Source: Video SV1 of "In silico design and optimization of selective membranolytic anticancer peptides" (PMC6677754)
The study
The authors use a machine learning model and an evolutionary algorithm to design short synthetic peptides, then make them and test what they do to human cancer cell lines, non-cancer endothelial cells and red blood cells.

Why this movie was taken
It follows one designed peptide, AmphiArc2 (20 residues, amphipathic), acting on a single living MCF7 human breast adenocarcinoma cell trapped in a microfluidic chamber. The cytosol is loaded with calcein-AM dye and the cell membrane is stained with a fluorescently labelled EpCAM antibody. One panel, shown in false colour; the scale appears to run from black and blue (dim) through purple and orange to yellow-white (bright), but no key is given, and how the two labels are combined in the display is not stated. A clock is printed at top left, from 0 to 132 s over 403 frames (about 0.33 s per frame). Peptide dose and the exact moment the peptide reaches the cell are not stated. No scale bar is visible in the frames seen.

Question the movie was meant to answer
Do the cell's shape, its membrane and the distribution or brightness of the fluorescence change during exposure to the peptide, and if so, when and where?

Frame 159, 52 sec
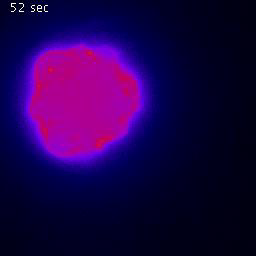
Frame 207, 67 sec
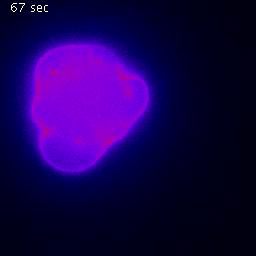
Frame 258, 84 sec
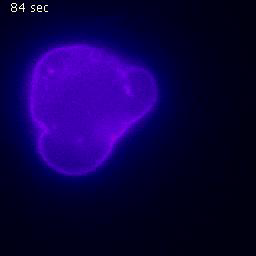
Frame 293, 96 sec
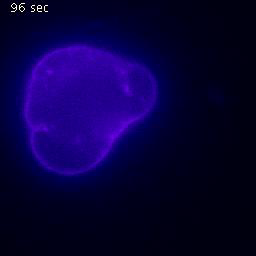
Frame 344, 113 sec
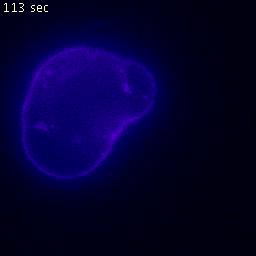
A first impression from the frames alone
Dye loss speeds up only after swelling and blebbing are established. The frames show bulges from about 39-41 s and clear domes by 60-64 s. By the measurements in the notes, whole-cell fluorescence then falls at about 2% per second between about 67 and 100 s, against 1.1-1.2% before, while the EpCAM-rich patches do not fade faster. Dilution should not change a whole-cell sum, and constant bleaching should not accelerate. Inference: ions and water enter first, and calcein escapes only once lesions enlarge or the unfolded membrane becomes leakier. That would be a staged failure rather than immediate pore-type dye release. Light damage or dye moving out of focus remain alternatives.

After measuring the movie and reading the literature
Dying cell swells first, then fades faster
In the one breast cancer cell filmed with a membrane-attacking peptide, swelling begins at about 32 s but the whole-cell glow starts to fade almost twice as fast only at about 66-71 s, which fits a membrane failing in stages but has no control to rule out light effects or dye that brightens as it is diluted.

The decisive control, an untreated cell under the same light, does not exist in this paper's files, and there is one cell in one movie. Cause and mechanism are therefore untested. What can be tested is whether the fading really speeds up, and when.

It does, in 1 of 1 cell. I converted the false colour back to brightness, which worked cleanly without saturation, and summed light in a fixed area containing the cell throughout. Fractional loss is 1.1-1.2 % per second until about 35 s, drifts to 1.4 by 67 s, reaches 2.2 between 75 and 100 s and returns to 1.2. Area turns upward at 32-34 s; the main knee in brightness is at 66-68 s. Different areas, the whole frame and shifted zeros agree, and a simulated constant decay stays flat.

Two results limit the claim. In absolute units the loss rises only from 0.71 to 0.82 % of the initial light per second and soon falls: the effect is mostly a loss that stays high while the pool shrinks. And a small first knee at 30 s coincides with swelling, so 'only after' overstates it. The claim that bright patches do not fade faster is only partly true.

Fixed-rate processes, bleaching included, cannot give a rising fractional rate, and that fit fails. A dimming lamp is unlikely: the lower-dome rim holds while its interior falls, although the right-dome rim is too noisy to confirm this. Of the models tried, a loss rate stepping up at about 71 s fits best. Dequenching with constant loss fits worse and predicts the rise too early, but it could contribute. Loss proportional to area stretch also misplaces the knee, which speaks against the simplest version of the first reader's membrane-unfolding idea. Lesion growth or continued peptide binding fits as well as anything. I put a true late rise in permeability at about 60%. 'Ions first, dye later' is not shown, because early leak and bleaching cannot be separated.

The paper reports shape change and leakage from 30 s and dye gone by 95 s, without rates; Fig. 1c gives four stills, and the supplement equates fading with permeabilization. The nearest paper opened shows melittin swelling then blebbing cancer cells within a minute; swelling before large-molecule permeability is known in pyroptosis, and delayed leakage in vesicles and bacteria. What is left is a measured lag in one cell; the group's method paper was not available to read.

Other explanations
1. Dequenching: calcein partly quenched in the cytosol brightens as it is diluted and hides early loss. A constant loss of 2.3 %/s with quench strength 1.45 fits 4-92 s with rms 0.012, better than one exponential (0.045), worse than two knees (0.0037). Over the whole movie, with a membrane term, it reaches rms 0.020 for three volume guesses and puts the rise too early (1.70 at 50-66 s, measured 1.36). Also against: the region rate does not dip when swelling begins, and the full-movie fits need 3-4-fold quenching from 1 uM loading, which seems high. Not excluded as a contributor. About 20%.

2. Increasing peptide binding with a threshold or lesion growth, unrelated to swelling. Same curve; cannot be separated here; counted inside the permeability-rise probability and, given the step-like shape, favoured over stretch.

3. Photobleaching or lamp change. Constant bleaching cannot accelerate; lower-dome rim is steady, right-dome rim is too noisy to help. Light-driven membrane damage is untested. About 10%.

4. Light leaving focus or region. The whole frame agrees; the near halo is 0.28 of core to 67 s, then 0.36 by the end, probably because fixed background and rim weigh more in a dim cell. About 5%.

5. Display zero or gamma. Gamma only rescales the rate and zero shifts leave the rise. About 3%.

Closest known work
Nearest opened: PMC6797111 (passages), melittin on AGS, COLO205 and HCT-15 cancer cells: swelling then blebbing within 30-60 s and material expelled. Same order of shape changes by a lytic peptide; calcein was scored live/dead at fixed times. Left as new here: a time lag of about 35 s between area rise and faster fading, in one MCF7 cell.
PMC6294780 (opened, passages): pyroptosis; ion flux and swelling precede rupture, early pores exclude 400-600 Da dyes. Same staged logic; other cause, minutes scale.
PMC9280716 (opened, passages): single vesicles under antimicrobial peptides; lag, threshold, pore expansion, bleaching controlled for. No swelling cell.
PMC11292251 (opened, passages): calcein in single E. coli under nona-arginine flat to about 125 s, then leaks. No swelling link.
PMC3217904 (opened, passages): osmotic pores release protein from HeLa cells; no lytic peptide.
PMC11430820 (opened, passages): melittin and magainin pores and asymmetric tension; no cells.
PMC9866941, PMC10904871 (opened): not close.
Not read: Armbrecht 2017, Lab Chip, reference 23, not found by search; it may already hold such traces.

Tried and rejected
Repeated frames, saturation, gamma and wrong zero. Region size and light lost outside it. Core or mean intensity as the readout: speeds up from 35 s because swelling thins the signal, so only fixed-region sums were used. Whole-contour rim excess turned negative and was dropped; dome rims were usable only at the lower dome, noisy at the right, failed at the top. Escaping-dye plume: only a bright body passing at 3.6-3.9 s and a static streak, probably debris. Constant loss with quenching: fits partly, not excluded. Loss proportional to area strain: rms 0.016, better than quenching (0.020) but misplaces the knee.

